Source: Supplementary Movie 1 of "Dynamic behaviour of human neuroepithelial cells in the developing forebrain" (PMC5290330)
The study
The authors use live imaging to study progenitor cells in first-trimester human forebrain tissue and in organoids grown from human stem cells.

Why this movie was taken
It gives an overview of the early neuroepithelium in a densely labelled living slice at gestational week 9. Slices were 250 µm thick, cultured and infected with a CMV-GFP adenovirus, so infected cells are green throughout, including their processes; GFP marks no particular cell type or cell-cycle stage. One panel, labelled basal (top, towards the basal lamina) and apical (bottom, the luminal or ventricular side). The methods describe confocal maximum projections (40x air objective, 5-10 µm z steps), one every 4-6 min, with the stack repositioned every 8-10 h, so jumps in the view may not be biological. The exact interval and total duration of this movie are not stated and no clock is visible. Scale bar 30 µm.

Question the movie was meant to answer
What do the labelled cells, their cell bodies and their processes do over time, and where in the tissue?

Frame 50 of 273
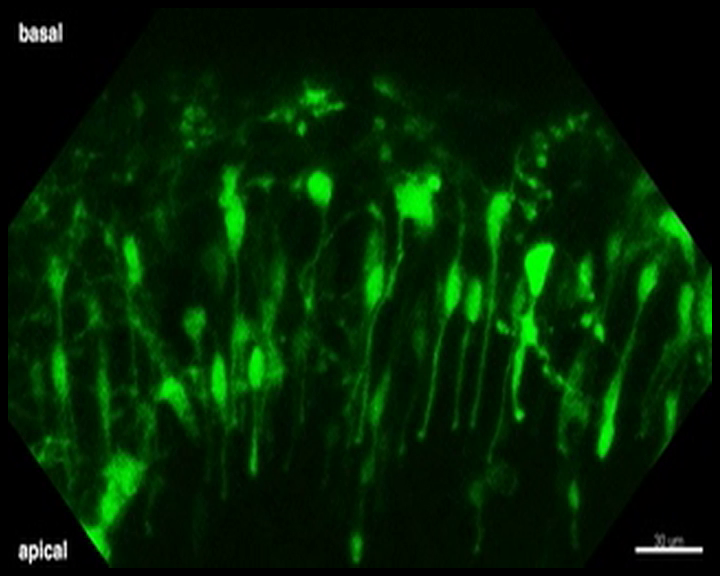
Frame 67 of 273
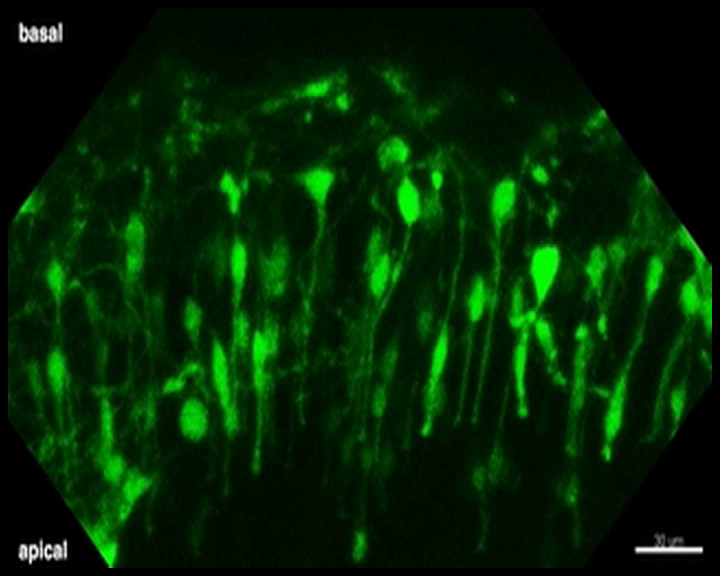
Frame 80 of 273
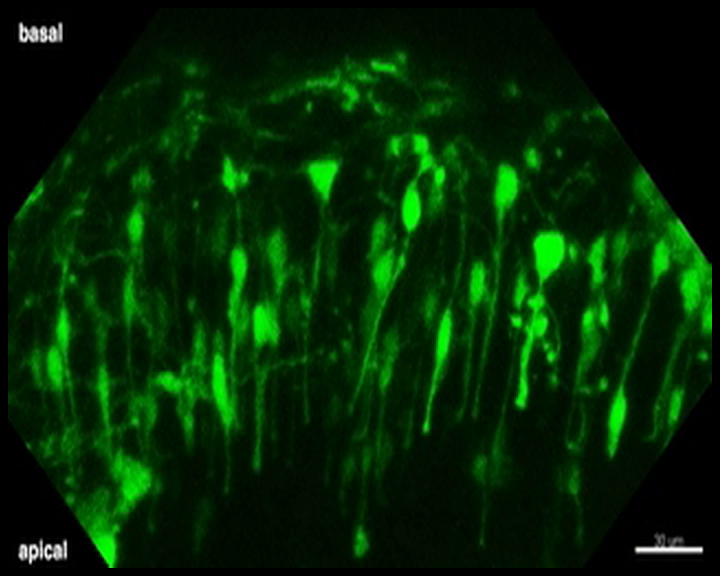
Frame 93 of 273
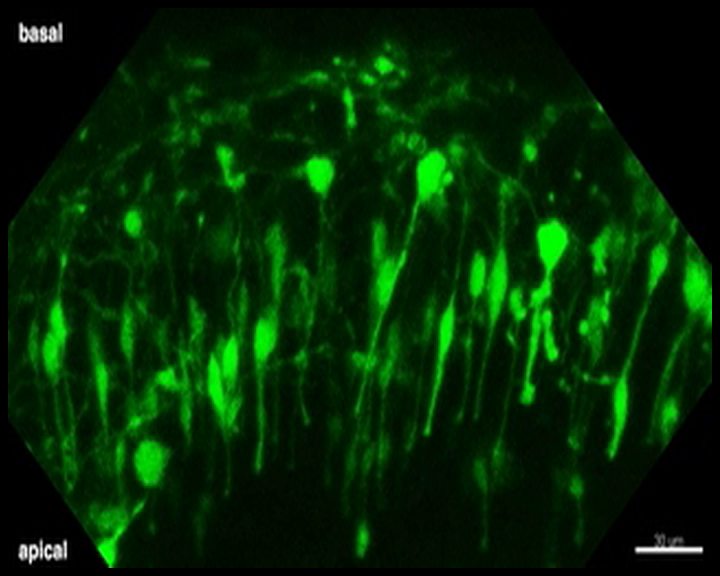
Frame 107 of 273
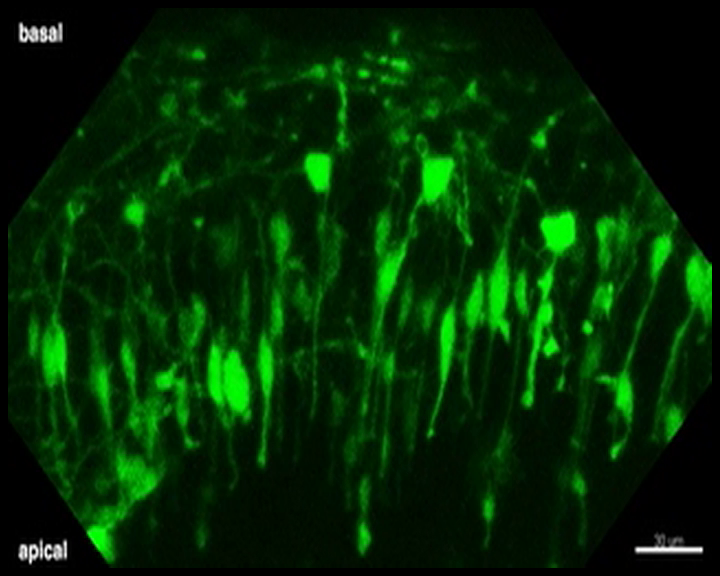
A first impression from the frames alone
A fast apical nuclear run ends in long-term parking, without division. Seen: one of a pair of mid-depth somata drops about 20 µm by frame 67. A spindle cell in that place can then be matched in every later sampled frame to 273, at almost constant depth, with no rounding or split. At the methods' 4-6 min interval, about 200 frames is roughly 14-20 h, but the interval of this movie is not stated. Established: a G2 descent is normally followed by mitosis. Inference: a fast directed apical run does not by itself identify G2, contrary to how the notes read this run. The cell could be arrested, quiescent, a different progenitor type, or a young neuron repositioning. A division between sampled frames with exact replacement is possible but unlikely.

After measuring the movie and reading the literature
Nucleus dives toward the ventricle without dividing
In a slice of early human brain, one long thin progenitor-like cell shot its cell body about 25 µm toward the inner (ventricular) surface, and later dipped almost to that surface and came back, but never rounded up or split for the rest of the film.

Nothing in this movie reports cell-cycle phase, fate or force, so why the nucleus moved is untested. What follows concerns one tracked cell.

In progenitors of the developing brain the nucleus travels along a long thin cell, and a fast run to the ventricular side normally announces division. The first reader saw one cell make such a run and then sit still, undivided, to the end.

The run and the missing division are real. The soma fell about 25 µm between frames 61 and 66 while its neighbour and its own apical end-bulb stayed in place. Segmented in every valid frame, it remains one spindle, never wider than 8.1 µm after frame 67, in one unbroken kymograph band. A neighbour that descended became a 14-16 µm wide body and had split by frame 113.

The parking is not real. The soma drifted basally, dropped another 25.5 µm in frames 112-121 to within about 6.5 µm of the end-bulb, buckling its apical process, and came back by 126. A smaller dip followed at 174-182. None of the three excursions ended in division. The second overlaps the neighbour's division, so it may be passive.

A dim swelling entered the apical process before the first run. It did not precede the other two, and GFP totals do not exclude a passing dim cell. This counts against a swelling-led mechanism.

Of four apical runs inspected here, one divided promptly, the target did not, a left-edge cell showed no rounding in sampled frames but overlaps a neighbour, and one is ambiguous. This is no rate, and the other two movies could not test it.

The file is probably Supplementary Movie 3, at 5 min per frame (inference), giving about 17 h after the run. The paper reports a cycle of 36±7 h, shortest 23 h, and at most 5.5 h from apical arrival to cytokinesis. The run was therefore probably not an ordinary G2 run, as the reader inferred, though it stopped short of the border; 17 h is no evidence of arrest.

Best explanation: non-G2 excursions in a radial-glia-like cell (60%), with cell length in the plotted RG range. Main rival: an attached young neuron (22%).

Figs 1-4 and Supplementary Fig 3 do not show it. The nearest opened paper is on mouse photoreceptor nuclei that repeatedly run apically without dividing. What is left as new is one human forebrain example. A cycle reporter with SOX2/DCX staining, scoring every fast run by outcome, would decide.

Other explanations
1. Committed young neuron or differentiating daughter, still apically attached, moving its soma (22%). For: swelling ahead of the first run resembles the dilation-elongation-movement sequence of migrating neurons; thick basal process late; apical end not traceable by frames 264-273; 4 of 12 early RG-like daughters were DCX+. Against: no stain; swelling in 1 of 3 excursions; loss of the apical end coincides with general dimming.
2. Aborted or arrested G2 run (13%). For: fast and apical. Against: stopped short, drifted back, dipped again without rounding.
3. Missed division or replacement by another cell (under 3%). Against: every-frame segmentation, continuous band and end-bulb.
4. Drift, focus or repositioning (under 2%). Against: neighbours and end-bulb stay put.
Swelling only: a second, dimmer cell passing along the process remains a serious alternative, since strip GFP rose about 18%.

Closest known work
Nearest in kind, PMC8356022 (opened): post-mitotic mouse photoreceptor nuclei repeatedly make rapid dynein-driven apical translocations, then move basally more slowly. Same: fast apical movement without division. Differs: mouse retina, neurons, many cells.
PMC2791877 (opened): zebrafish retina; over 90% of the cycle is stochastic motion, persistent apical runs occur in G2 before division. Here no division follows.
PMC7538155 (opened): random apical/basal switching in G1/S, crowding; no direct neighbour transfer found.
PMC11659106 (opened): mouse telencephalon, apical nucleokinesis 42-47 µm in 96-181 min; takes the start of apical migration as G2 entry.
PMC5532600 (opened): swelling ahead of the nucleus described as specific to migrating neurons.
Left as new: one example, in first-trimester human forebrain, of a long apically anchored cell doing this.

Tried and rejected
Missed mitosis: rejected by every-frame shape check. Drift or splice as cause of the run: rejected. 'Parked at constant depth': rejected, two later excursions. Arrest or quiescence: not supported, about 17 h is under the shortest cycle (23 h). Swelling as a general lead-in: came out against, 1 of 3 excursions. Swelling as pure transfer of soma GFP: not proven, total rose about 18%. Cell at x about 245 as a second dividing control: dropped, ambiguous identity. Late apical detachment: cannot be told from dimming. Automatic stabilisation of s4: two large registration jumps, so no measured negative.

